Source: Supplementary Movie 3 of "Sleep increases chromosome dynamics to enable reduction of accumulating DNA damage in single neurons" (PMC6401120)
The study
The authors image chromosome markers in single cells of live zebrafish larvae at different times of the day/night cycle, and ask how chromosome motion relates to sleep, neuronal activity and DNA double-strand breaks.

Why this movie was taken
It is the representative daytime example (label "Day"; daytime imaging was at ZT4, 4 h after lights-on); Movie 4 is the night counterpart. It shows one telencephalic neuron in a 6-day-old tg(HuC:Gal4)/tg(uas:EGFP-Terfa) larva, mounted in agarose and paralysed, with no other treatment mentioned. EGFP-Terfa (green) marks telomeres as spots in the nucleus. Confocal z-stacks (30 planes, 0.3 µm apart, 50 cycles) were tracked in 3D in Imaris. The thin coloured lines appear to be the tracks, coloured by time (blue early, red late); they are already drawn in the first frame. The round green balls may be detection markers over the spots (not stated). Single panel. The clock runs from 0 to 9 min 24.6 s. Scale bar 1 µm.

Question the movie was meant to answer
How, and how far, do individual telomeres move within one neuronal nucleus during the day?

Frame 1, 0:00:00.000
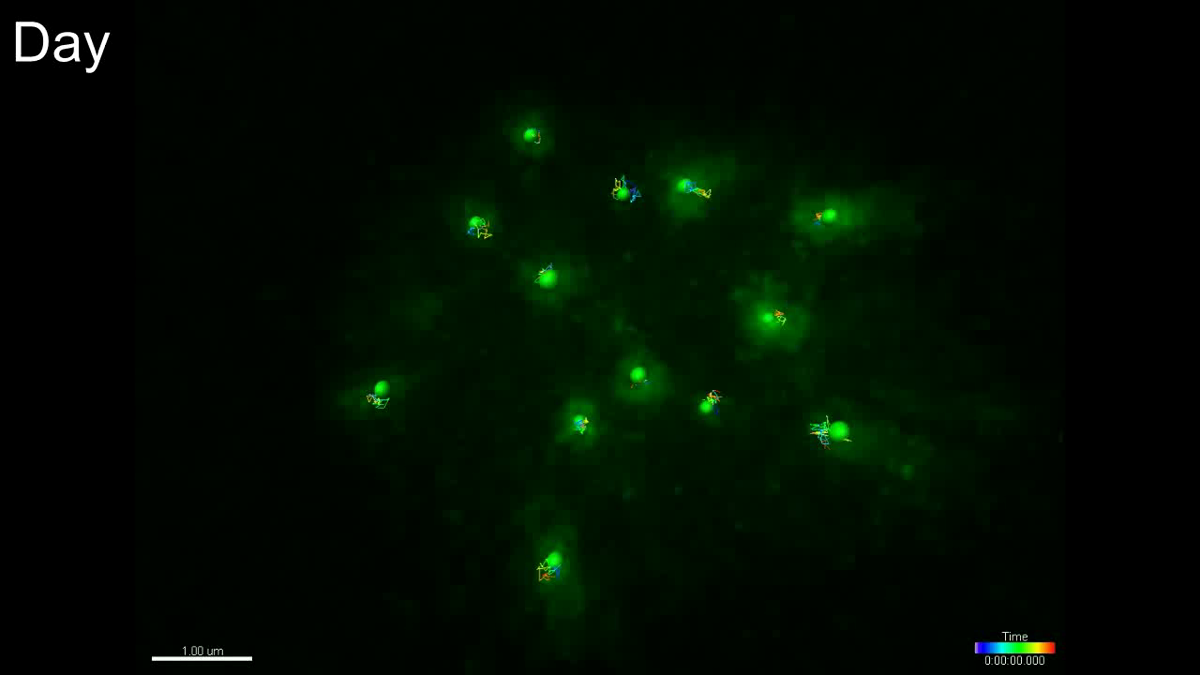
This is the nucleus of a single telencephalic neuron in a living larva, seen through its chromosome ends. Terfa, the zebrafish orthologue of TRF2 (PMC8887477), is a shelterin protein that binds duplex telomeric repeats, so each EGFP-Terfa focus reports a telomere, or several lying too close to resolve. Thirteen marked foci spread over about 4.5 µm, roughly the span expected of a small neuronal nucleus. A diploid zebrafish cell has 50 chromosomes and so about 100 telomeres, so most must be clustered, too dim or untracked.

Differentiated neurons normally stay out of the cell cycle, so no spindle should be pulling on these chromosomes. In other interphase nuclei, thermal and ATP-dependent forces jostle chromatin, while polymer linkage, crowding and attachment to the lamina or other nuclear structures restrain it. The experiment asks how much freedom that balance leaves in daytime, four hours after lights-on, as a reference for night.

At time zero the telomeres are dispersed through the nucleus rather than gathered at one pole. The tracks, already drawn for later times, fold back into tangles mostly 0.2–0.4 µm across, far smaller than the spacing between most foci. That suggests confined local motion, with some telomeres ranging farther than others; whole-nucleus drift could contribute and remains to be judged.

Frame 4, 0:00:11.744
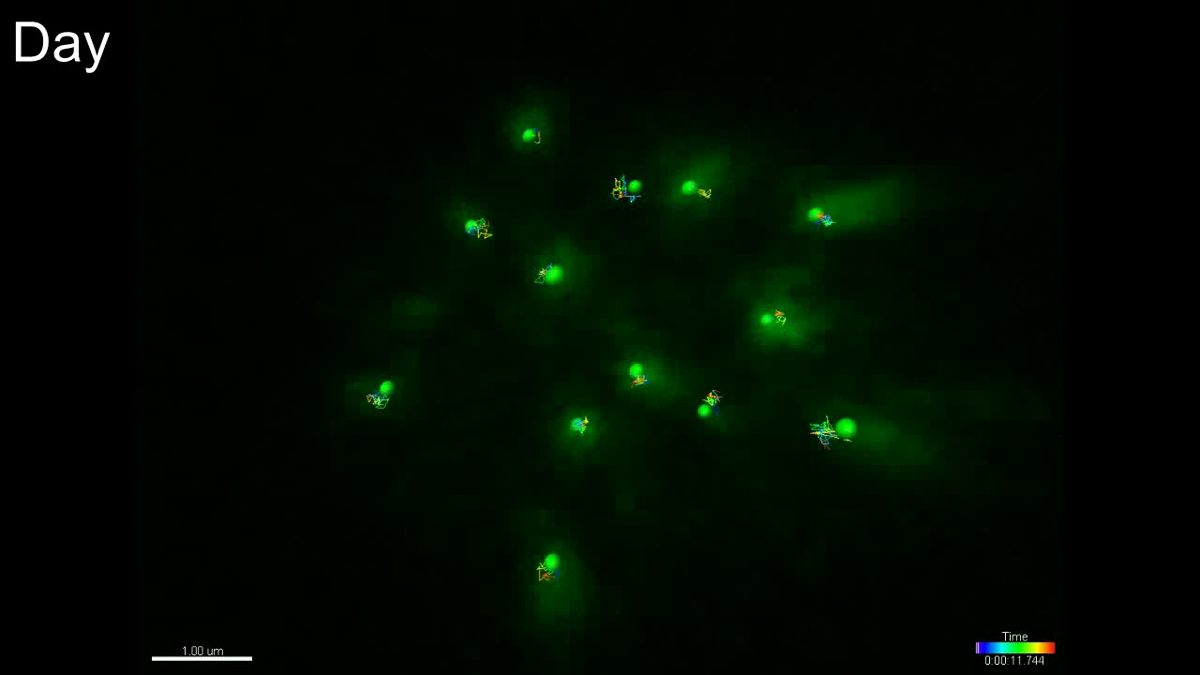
The telomeres are already moving independently within one imaging cycle of about 11.5 s. Two of them each shift by about 0.15 µm, in opposite directions, while a close neighbour of one barely moves. Most of the other foci shift by 0.02–0.08 µm in mixed directions, and the smallest of these steps may be no more than localisation error. A drifting nucleus would carry all thirteen the same way, so drift cannot explain the largest steps, although slight nuclear deformation could still contribute.

The overall arrangement is unchanged, with no foci visibly merging or splitting. This fits chromosome ends jostled by thermal and ATP-dependent forces within their local chromatin. The uneven steps may reflect differences in tethering or crowding, but a single step cannot separate those from chance. The projection also hides movement in depth. The haze changes shape around several foci, but it is too diffuse to read as a change in telomere structure or Terfa binding.

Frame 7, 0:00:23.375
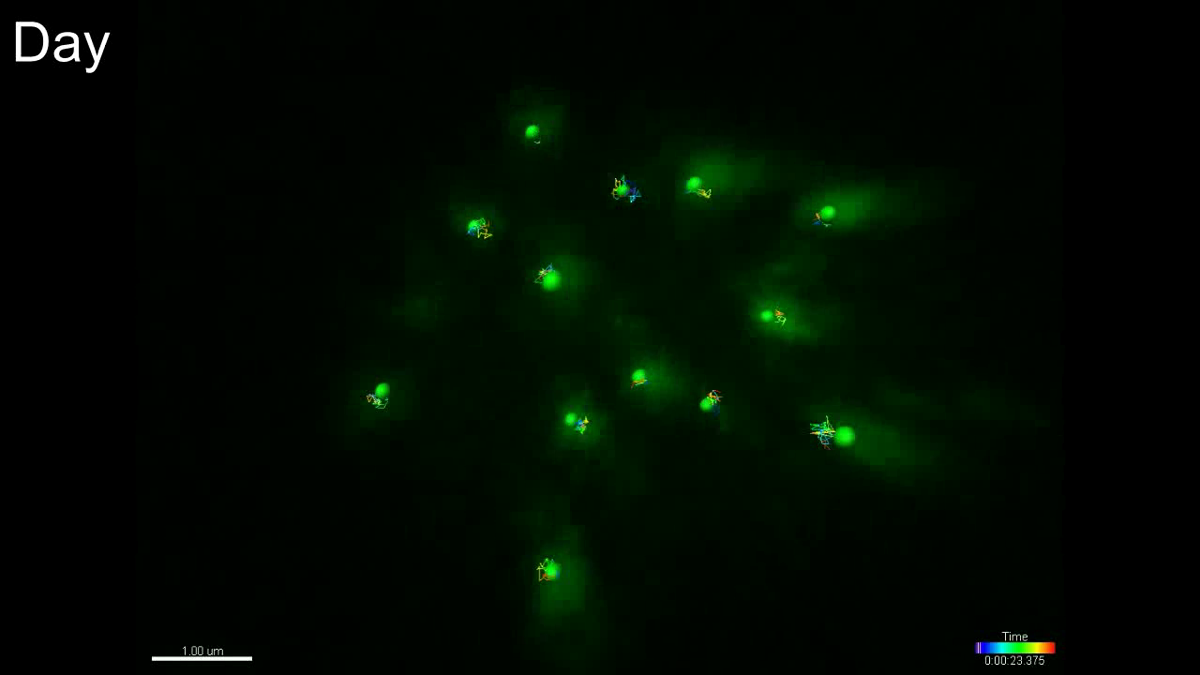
Every chromosome end stays in its own neighbourhood while its local chromatin keeps jostling it, so 23 s of daytime motion produces fluctuation without rearrangement. The two most mobile telomeres shift by about 0.12–0.13 µm in opposite directions and away from each other, while most others move by 0.03–0.1 µm.

The displacements of all thirteen nearly cancel, leaving a net shift of only about 0.01 µm. Thirteen independent steps of this size would usually leave about 0.02 µm, so the positions have probably been aligned to one another before display. The movie then shows motion within the nucleus and cannot say how much the nucleus itself drifted or turned. Two telomeres less than 1 µm apart, near the centre of the group, move in opposing directions. Uniform stretching of the nucleus would carry such close neighbours similarly, so their motion is probably local, though localisation error adds to steps this small.

The root-mean-square step is about 0.08 µm in projection, consistent with slow, tethered chromatin rather than free particles. Whether thermal agitation or ATP-driven activity dominates cannot be read from these steps, and two intervals are too few to demonstrate confinement.

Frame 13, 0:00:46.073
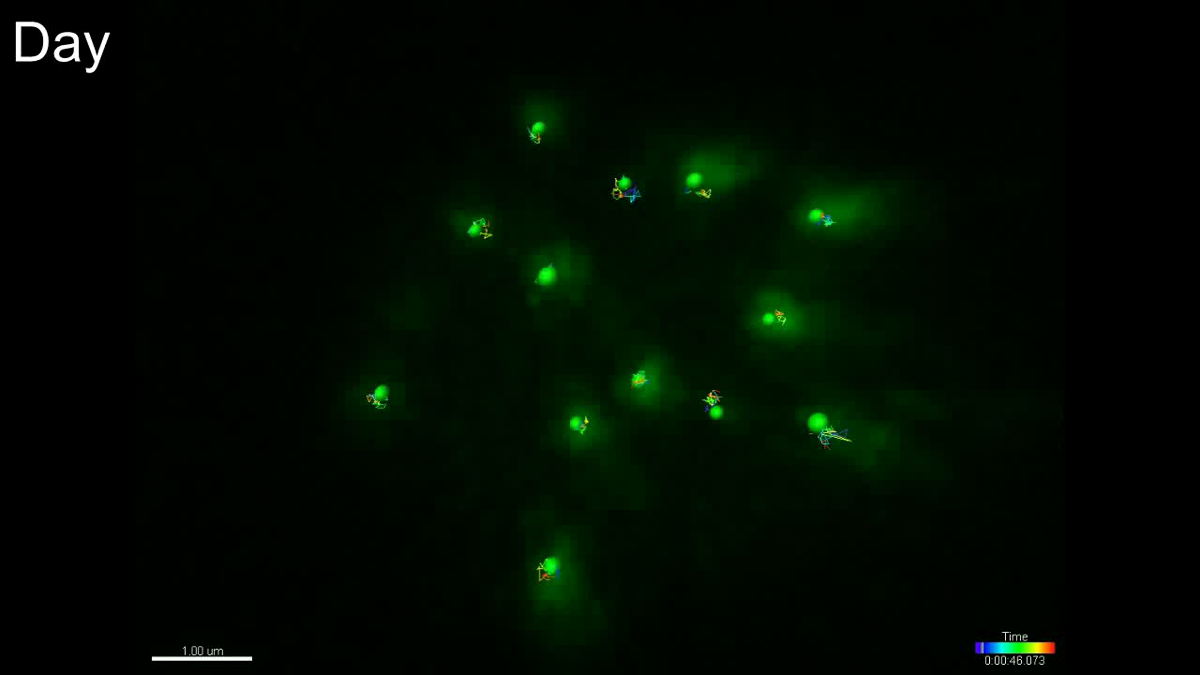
One telomere near the edge of the group makes the widest excursion so far, about 0.30 µm toward the group in two successive steps of roughly 0.12 and 0.18 µm. It had moved outward by only about 0.08 µm before, so most of this run carries it past its starting place to the other side of its tangled track; it is not yet a return. A loose tether, slack in its chromatin or a local ATP-driven push might allow it. Its path runs roughly along its elongated blur, where movement or error in depth would also appear, so its true sideways reach is uncertain.

A more central telomere does turn back, moving about 0.12 µm and mostly returning within the next cycle. Such a reversal fits chromatin pulled back by its own polymer chain or a tether, though some reversal is expected by chance and from localisation error.

The edge telomere and its nearest neighbour move toward each other, reducing their separation from about 1.4 to 1.0 µm without meeting. No common drift of the nucleus could do this. Most others shift by less than 0.1 µm, so mobility at this moment is concentrated in a few chromosome ends.

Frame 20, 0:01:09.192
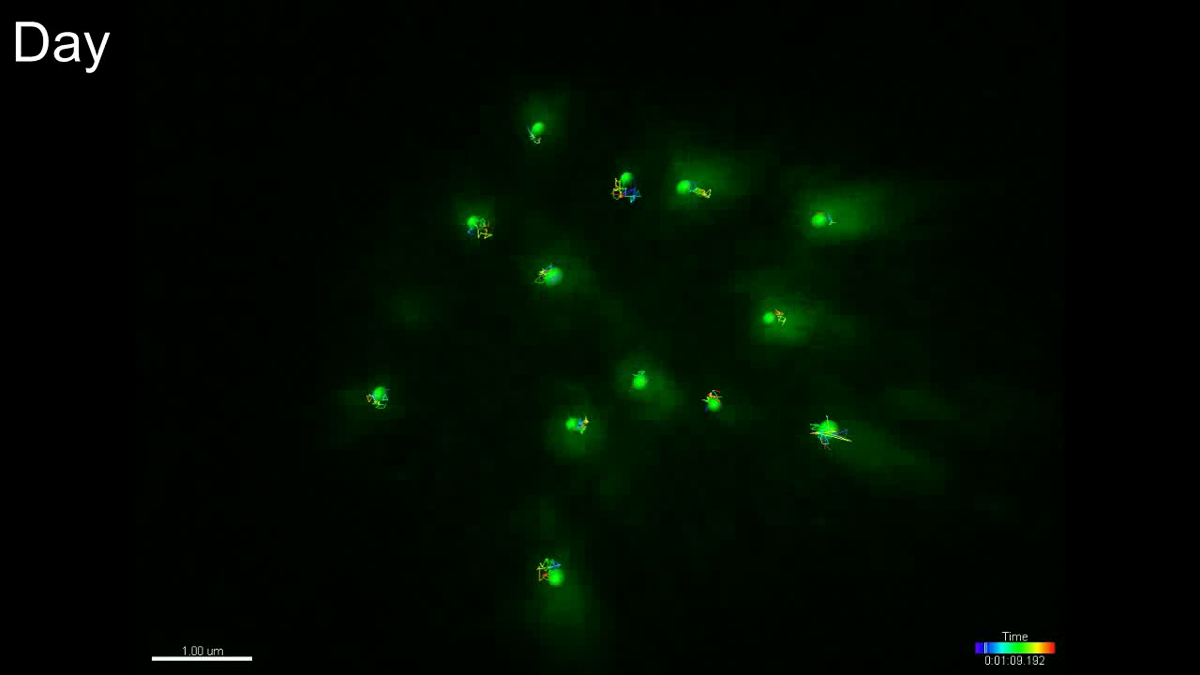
The most mobile telomere, near the edge of the group, now turns back. After its inward run it moves about 0.12 µm outward over two cycles, into the middle of its tangled track, and its distance from its nearest neighbour widens from about 1.0 to 1.2 µm. Their earlier approach therefore looks like a transient fluctuation rather than the start of pairing. This partial return fits an elastic restraint, probably the chromatin chain itself or an attachment, but a single turn could also be chance.

Displacement builds up only slowly across the nucleus. Over these 23 s the thirteen telomeres shift by a root-mean-square of about 0.07 µm in projection, against about 0.09 µm if their two steps were uncorrelated. Restraint would give such a shortfall, but so would error in placing each telomere, which also makes steps appear to reverse, and the sample is small.

Motion is also intermittent: the telomere farthest out from the group barely moves for one cycle, then shifts about 0.11 µm in the next. The steps remain uneven and mixed in direction, so these are local movements.

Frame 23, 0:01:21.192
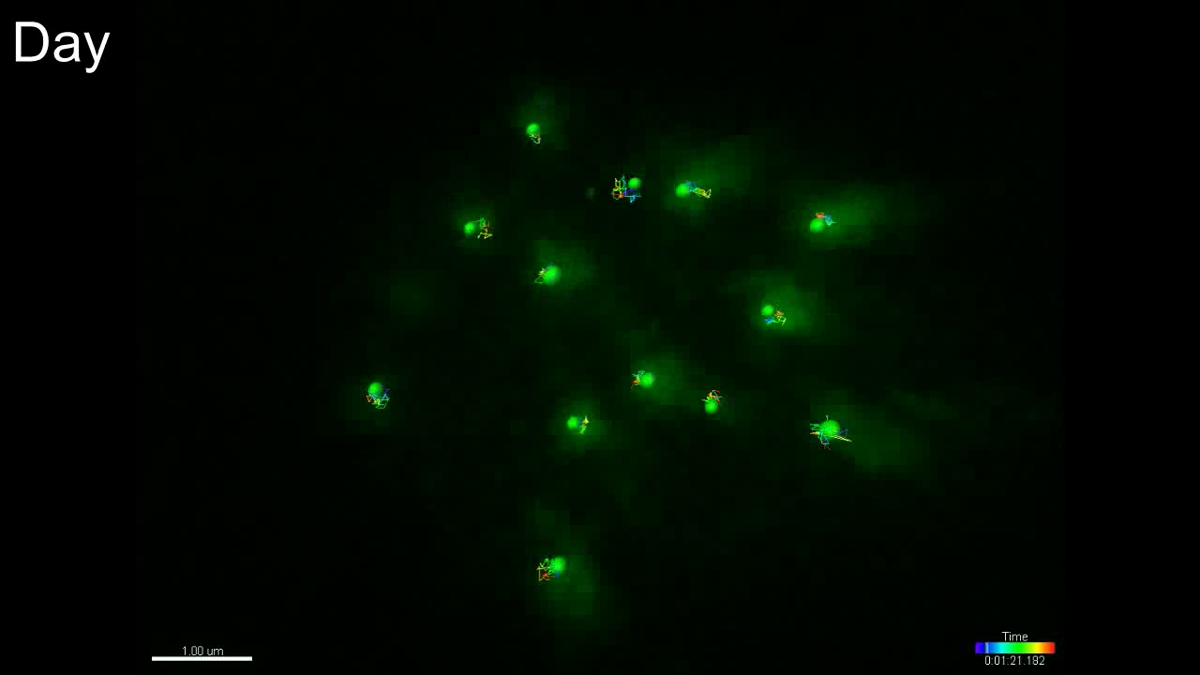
Mobility shifts from one telomere to another. The edge telomere that has ranged farthest so far now almost pauses, moving about 0.02 µm, while an outlying telomere at the far end of the group makes the largest step, about 0.12 µm inward. An end can therefore be quiet in one cycle and mobile in others, which suggests that a single step is a poor measure of how tightly it is tethered. The root-mean-square step is about 0.06 µm in projection, within the range seen so far.

The motion is not wholly uncorrelated. Most telomeres in one half of the nucleus and several in the other shift toward each other, bringing the halves about 0.07 µm closer on average. Slight nuclear deformation or tilt, or coupled chromatin domains, could do this, though in one step of thirteen points it may be chance. Steps within each half remain uneven, so local jostling still contributes.

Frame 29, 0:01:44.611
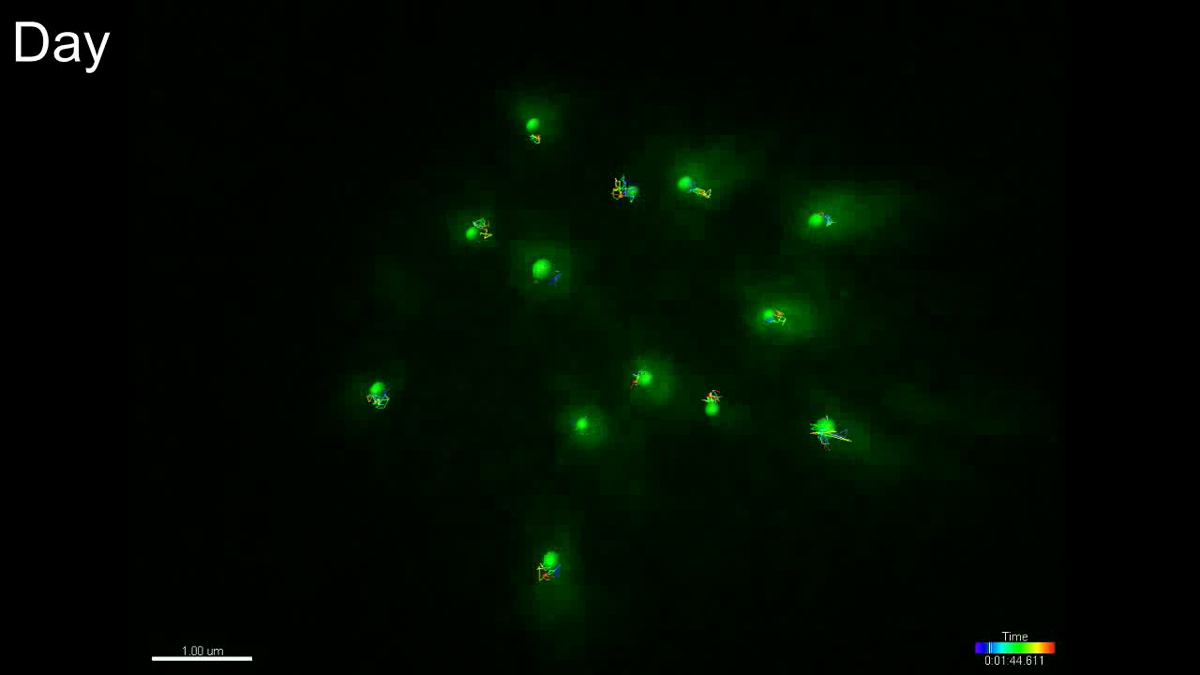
The telomeres enter a slightly quieter stretch, still moving as individuals. Their root-mean-square displacement over these 23 s is about 0.065 µm in projection, with single-cycle steps near 0.05 µm against roughly 0.055–0.09 µm earlier. With thirteen points this may be ordinary fluctuation rather than a change in chromatin state. The slight growth from one cycle to two is also compatible with diffusion, so this interval alone adds little evidence for confinement.

The edge telomere that had ranged farthest shifts about 0.05 µm, then about 0.07 µm roughly back, a small reversal that fits an elastic restraint but is within reach of placement error. In contrast, an inner telomere moves about 0.10 µm in one cycle and does not return in the next. A chromatin segment could be relaxing toward a new position within its local confines, but two cycles cannot tell.

The two halves of the nucleus first give back about half of their approach, then move slightly together again, which weakens the idea of sustained contraction or tilt.

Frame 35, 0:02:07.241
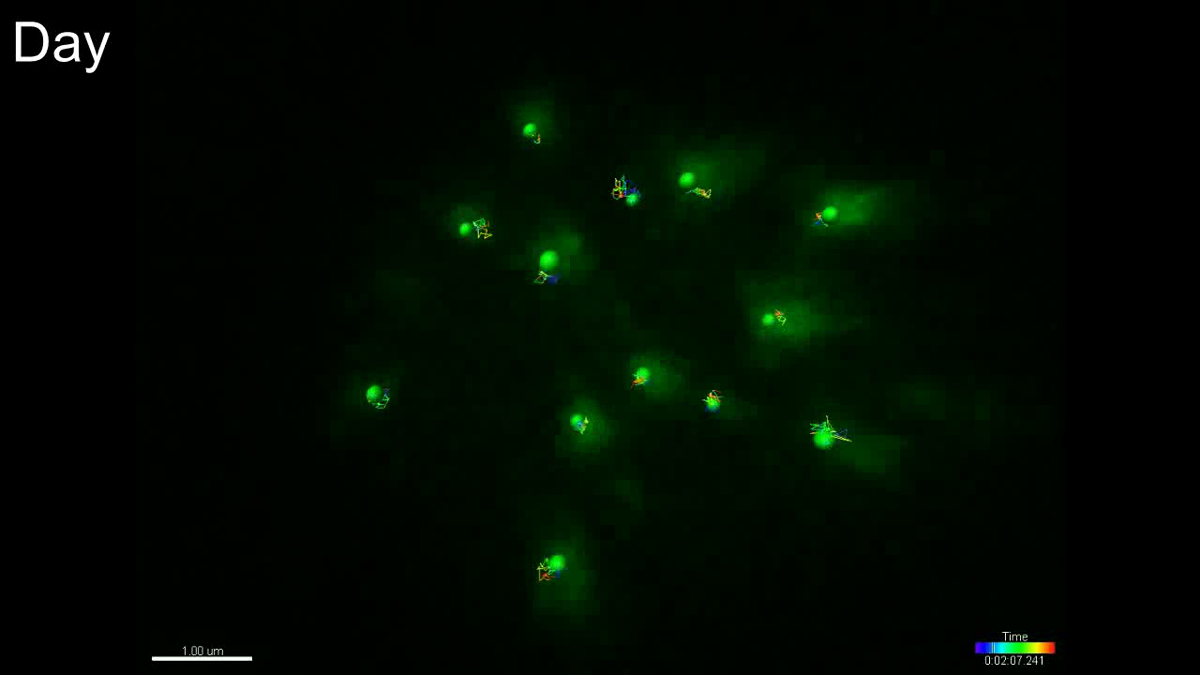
The quiet stretch ends as a few telomeres become mobile again, which favours ordinary fluctuation over a lasting stiffening of chromatin. Root-mean-square displacement over these 23 s is about 0.08 µm in projection, up from 0.065 µm, with most of the increase in the second cycle.

The edge telomere shifts about 0.13 µm outward, then about 0.14 µm back and sideways, another reversal that fits an elastic restraint. Another telomere at the same side of the group barely moves, then jumps about 0.19 µm outward, among the largest single steps so far. It may have been released briefly from a local contact or given an ATP-dependent kick, but its elongated blur makes localisation along this direction less certain.

Two neighbours about 0.6 µm apart move in opposite directions in the second cycle, so the motion is again local. An inner telomere moves about 0.11 µm without returning, probably still exploring its domain. The overall arrangement persists.

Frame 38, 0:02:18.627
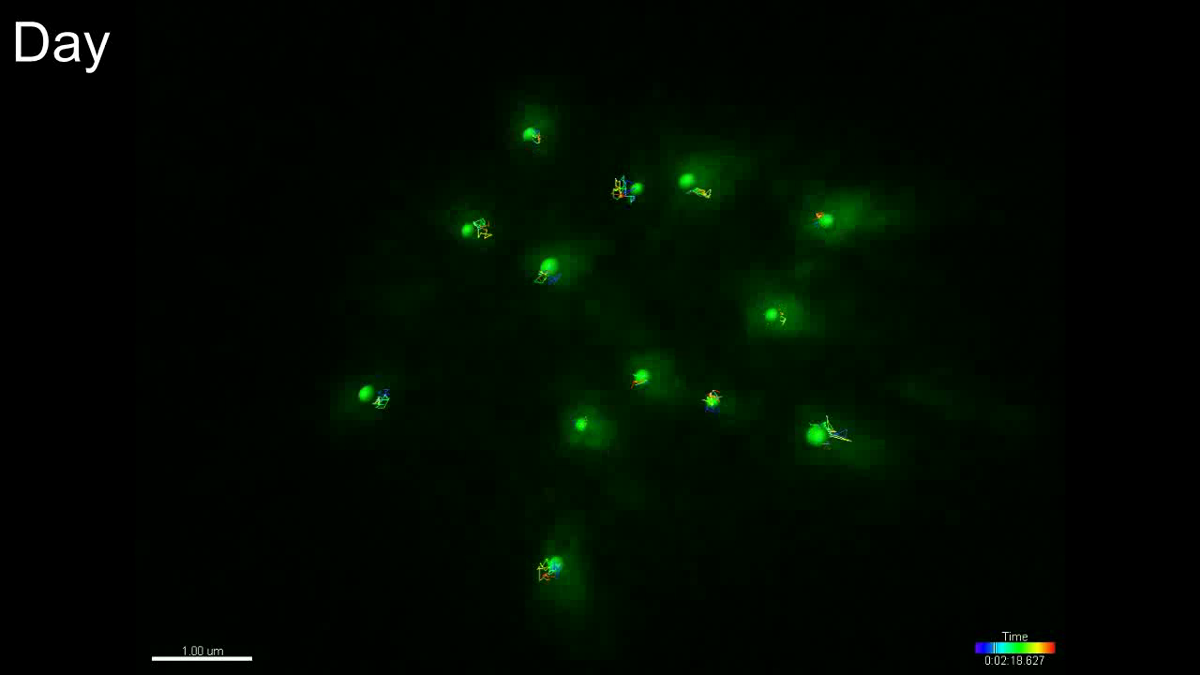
The two telomeres that stood out before are now drawn inward. The one that jumped about 0.19 µm outward gives back roughly 0.08 µm, so that excursion looks more like a fluctuation against a restraint than a lasting release, although its elongated blur could exaggerate both steps. The swinging edge telomere also moves about 0.09 µm inward.

The largest step, about 0.12 µm, belongs to an inner telomere, which closes from about 0.6 to 0.5 µm on a neighbour that hardly moves. Such a contrast over so short a distance again points to local forces or different tethering, not a shared flow of the nucleoplasm. Root-mean-square displacement is about 0.06 µm in projection.

An outlying telomere meanwhile moves about 0.07 µm outward, to the far margin of its own track. Whether it comes back will help to show if it is held there or free to wander.

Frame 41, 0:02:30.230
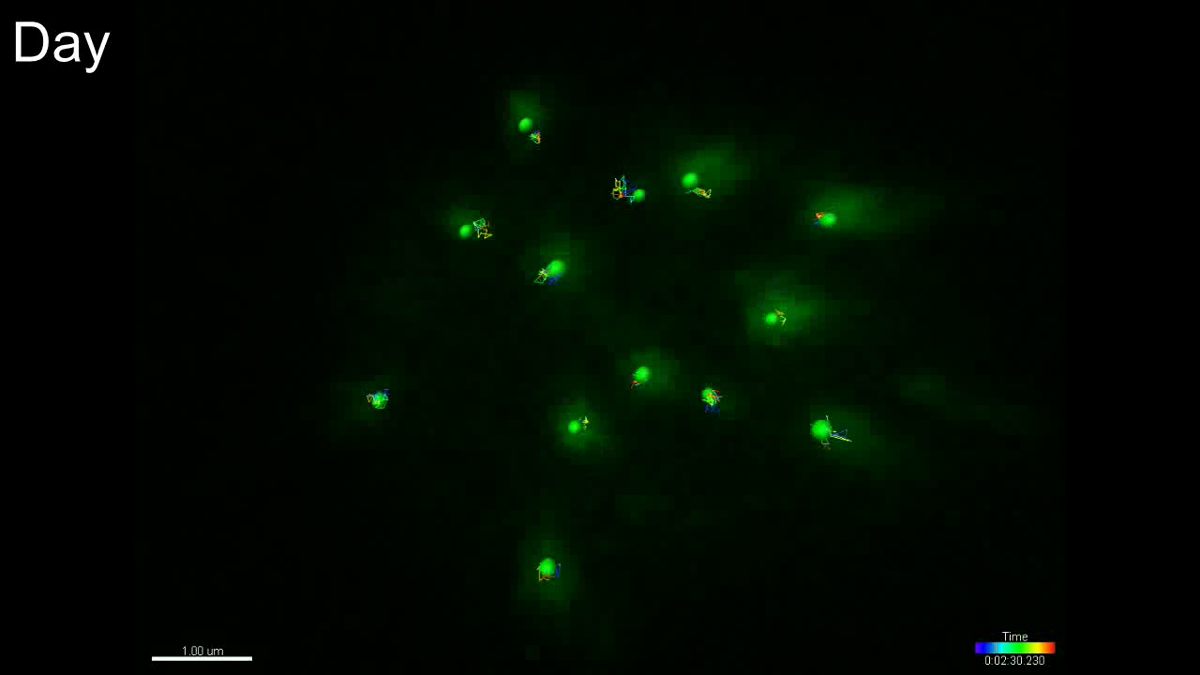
The outlying telomere that had drifted outward is now pulled back, making the largest step here, about 0.15 µm inward into the middle of its tangled track. Its outward excursion was therefore brief, and the quick return fits an elastic restraint, probably its own chromatin or an attachment, though one reversal could be chance.

Meanwhile another peripheral telomere moves the other way, stepping about 0.11 µm outward to the margin of its track. Whether it also returns will be a useful test of its restraint.

The neighbours that had closed to about 0.5 µm do not continue together: one slips sideways by about 0.07 µm while the other barely moves, leaving their separation almost unchanged. This gives no sign of pairing. Root-mean-square displacement is about 0.07 µm in projection, so the overall level of motion is steady.

